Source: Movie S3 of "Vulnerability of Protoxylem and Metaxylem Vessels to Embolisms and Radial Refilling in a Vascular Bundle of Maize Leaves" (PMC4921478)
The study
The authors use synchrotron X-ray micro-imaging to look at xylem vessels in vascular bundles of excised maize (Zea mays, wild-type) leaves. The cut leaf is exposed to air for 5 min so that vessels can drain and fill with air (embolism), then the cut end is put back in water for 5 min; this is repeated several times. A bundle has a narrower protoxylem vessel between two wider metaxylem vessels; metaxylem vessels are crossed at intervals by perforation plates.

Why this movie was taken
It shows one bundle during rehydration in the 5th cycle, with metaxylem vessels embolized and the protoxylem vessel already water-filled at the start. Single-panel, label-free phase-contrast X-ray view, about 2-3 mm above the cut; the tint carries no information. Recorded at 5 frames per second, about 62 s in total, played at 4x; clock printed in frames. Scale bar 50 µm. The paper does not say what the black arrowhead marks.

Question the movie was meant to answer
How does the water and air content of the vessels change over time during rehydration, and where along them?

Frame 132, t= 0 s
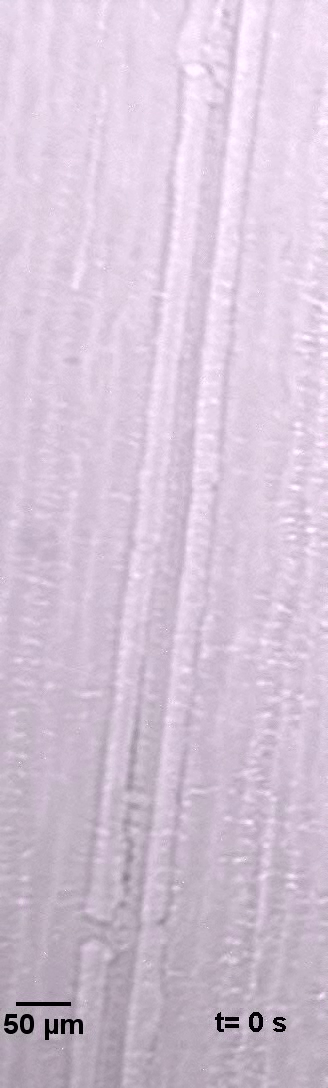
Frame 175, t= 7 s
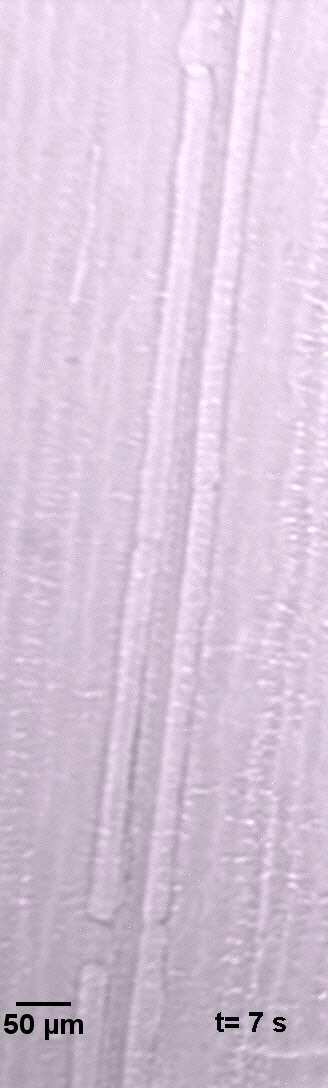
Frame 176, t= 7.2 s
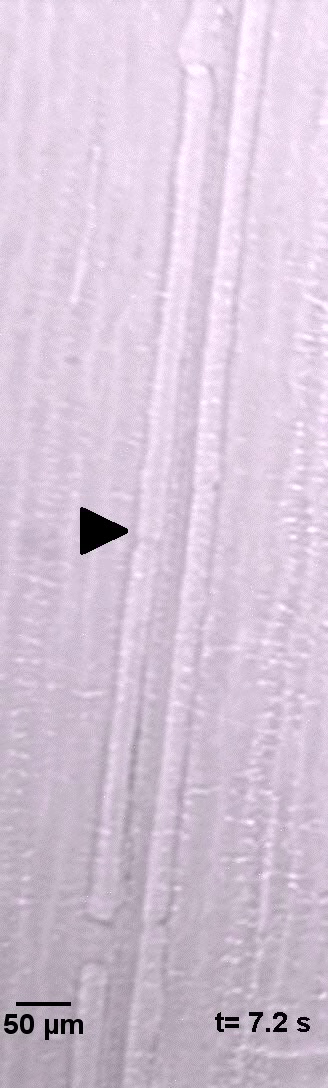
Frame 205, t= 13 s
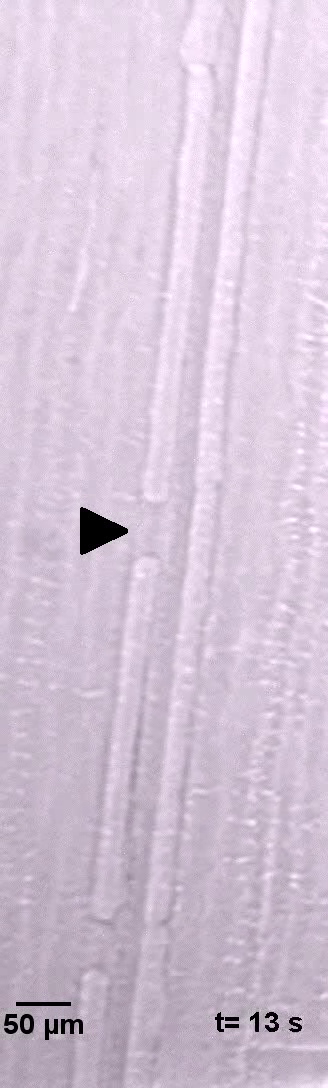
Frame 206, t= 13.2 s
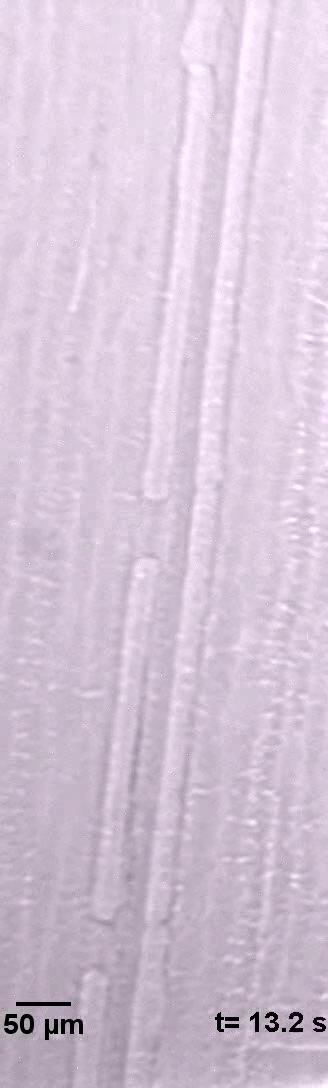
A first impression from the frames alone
Metaxylem wetting follows protoxylem clearing: does a filled protoxylem spill over sideways?. Seen: the banded pocket beside the lower plate clears by about 2 s, while water collects in the first metaxylem at that plate mostly in the first 3 s. The upper pocket has left the view by about 10 s, and a plug bridges the first metaxylem at 12 s after the lumen fades from about 9 s. Established: a narrower lumen pulls water by capillarity more strongly than a wider one. Inference: while gas remains in the protoxylem, its menisci keep its water under suction. Once the gas is gone, water pressure can rise towards that of the supply and water can cross pits into the wider vessel. That would be passive sequential refilling, with the protoxylem as a distributor. Weak point: the mid-vessel band was already darkening by 7 s, before the upper pocket had gone, and this is a single case.

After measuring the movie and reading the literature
Water bridge formed while protoxylem still held gas
In one rehydrating maize leaf bundle, gas in the narrow central vessel gave way to water ring by ring, but the wide vessel beside it began to wet before that gas had gone, and the narrow vessel still held gas higher up when the one water bridge seen to form appeared, so "empty of gas first, then spill over" did not hold there.

The tests that would show cause (blocking the protoxylem, measuring pressure, repeating over cycles) cannot be run here. What follows is one bundle in one rehydration.

When a cut maize leaf is given water again, its narrow protoxylem and two wide metaxylem vessels refill unevenly. The first reader proposed that gas leaves the protoxylem, its suction ends, and only then does water cross into the metaxylem.

The gas pockets are real. Beside the lower plate, a banded bright stretch of protoxylem darkens upward in jumps, the last interval filling at 2.0 s. A second pocket near the top retreats in steps from that same frame and crosses the movie's upper edge at 9.4-9.8 s. So the protoxylem was not "fully refilled" at the start, as the paper says.

The proposed order fails on three points. Water at the lower plate is there at t=0, and about a third of its growth precedes clearing of the pocket (lengths agree with Fig. 5C). The mid-vessel plug begins earlier than thought: with drift removed, a ring on the wall grows from about 3 s, is clear of noise by about 5 s, and bridges at about 12 s, beside protoxylem already water-filled at t=0. Third, Fig. 5A shows a taller field, where the upper gas pocket persists at 12, 20 and 34 s. It left the crop; the gas stayed. The one bridge seen to form did so while that protoxylem still held gas.

Water-filled protoxylem beside a plate is also not sufficient: of four metaxylem plates in view, two carried discontinuous water columns and two formed no sideways bridge. In favour of a local need for protoxylem water, two upper plates in Fig. 5A beside gas-holding protoxylem show no plug.

The best account is ordinary: water leaks into the wide vessel at particular sites near plate rims, builds a film, and bridges. The protoxylem as source is what the authors propose, but the route is untested, and water from living cells is not excluded. The ring appears at least as early on the far wall, which gives no support to direct spill-over.

One weaker idea survives. The lower pocket's last interval and the upper pocket's first fill in one frame, and ring growth follows within about a second, so joining of protoxylem columns might matter. It is a single coincidence.

Movies S1 and S2 show the opposite order, metaxylem first. The nearest paper opened is the source itself; Canny 2001, cited in PMC4861012, could not be read. Overall: an unreported detail is real, the proposed mechanism is contradicted in this bundle, and the general idea is already the authors' own.

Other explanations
1. Reader's version (last Px gas goes, suction ends, water spills): about 5%. For: pocket leaves the crop at 9.8 s, plug at 12 s. Against: Px gas persists at 12-34 s in 3 of 3 later panels checked; W1 grows before clearing; ring wetting from about 3 s; 2 of 4 plates beside water-filled Px do not bridge.
2. Reconnection version: loss of the LOWER pocket at 2.0 s joins the isolated column above to the supply and starts ring wetting: about 15%; it can be true together with the best account. For: last lower and first upper interval switch in one frame; ring rises from about 2.6-3 s. Against: 1 coincidence, no record before t=0, slow onset near noise, W1 already growing, 2 of 4 plates unresponsive.
3. Water from living cells or walls, independent of Px: about 20%. For: early far-wall wetting; the paper names osmotic flow. Against: W1 shrinks as W2 grows, suggesting a shared source, though that is not proof.
4. Drift, focus or codec artefact: under 3% for pockets and plugs (registered, discrete, W1 matches Fig. 5C); more relevant to ring onset and the one-frame coincidence.

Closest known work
Nearest: PMC4921478 (opened), the source; same bundle and same protoxylem-as-supplier proposal. Left as new: residual protoxylem gas and its stepwise retreat, and a wall ring about 9 s before the W2 bridge, in one bundle.
PMC6331423 (opened, passages): same group's model channel; meniscus stops at a mesh then accelerates, pressure builds; cites radial bypass; no protoxylem clearing order in passages read.
PMC4861012 (opened, passages): intact maize in drought; protoxylem less often embolized and suggested, citing Canny 2001, to help refill neighbouring metaxylem; no such refilling sequence in passages read.
PMC4263702 (opened, passages): same rehydration protocol with gold particles; refilling speeds, not sideways plug order.
Canny 2001 (maize leaf, protoxylem lacuna) could not be opened; search did not return it, so novelty against it is unchecked.

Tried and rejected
A first W1 edge tracker locked on to the plate; a narrower window then matched Fig. 5C. A first ring template included the printed arrowhead, giving false z>100 from frame 176; remade without it. The bright block at 7-13 s in the tissue-subtracted kymograph is also the arrowhead. Unregistered difference images showed edge drift; registered ones kept the ring. A late fall of 8-10 grey levels at the upper Mx1 plate was checked: it stays at the plate line (y about 71), and the lumen is bright on both sides to 61.4 s, so not a bridge. My first Mx2 check (y 100-860) had left out its lower plate; added in a check. Codec refresh as cause of the simultaneous jumps at frame 150 is unlikely, since other intervals switch at other frames, but not excluded. Figure panels were read by eye.

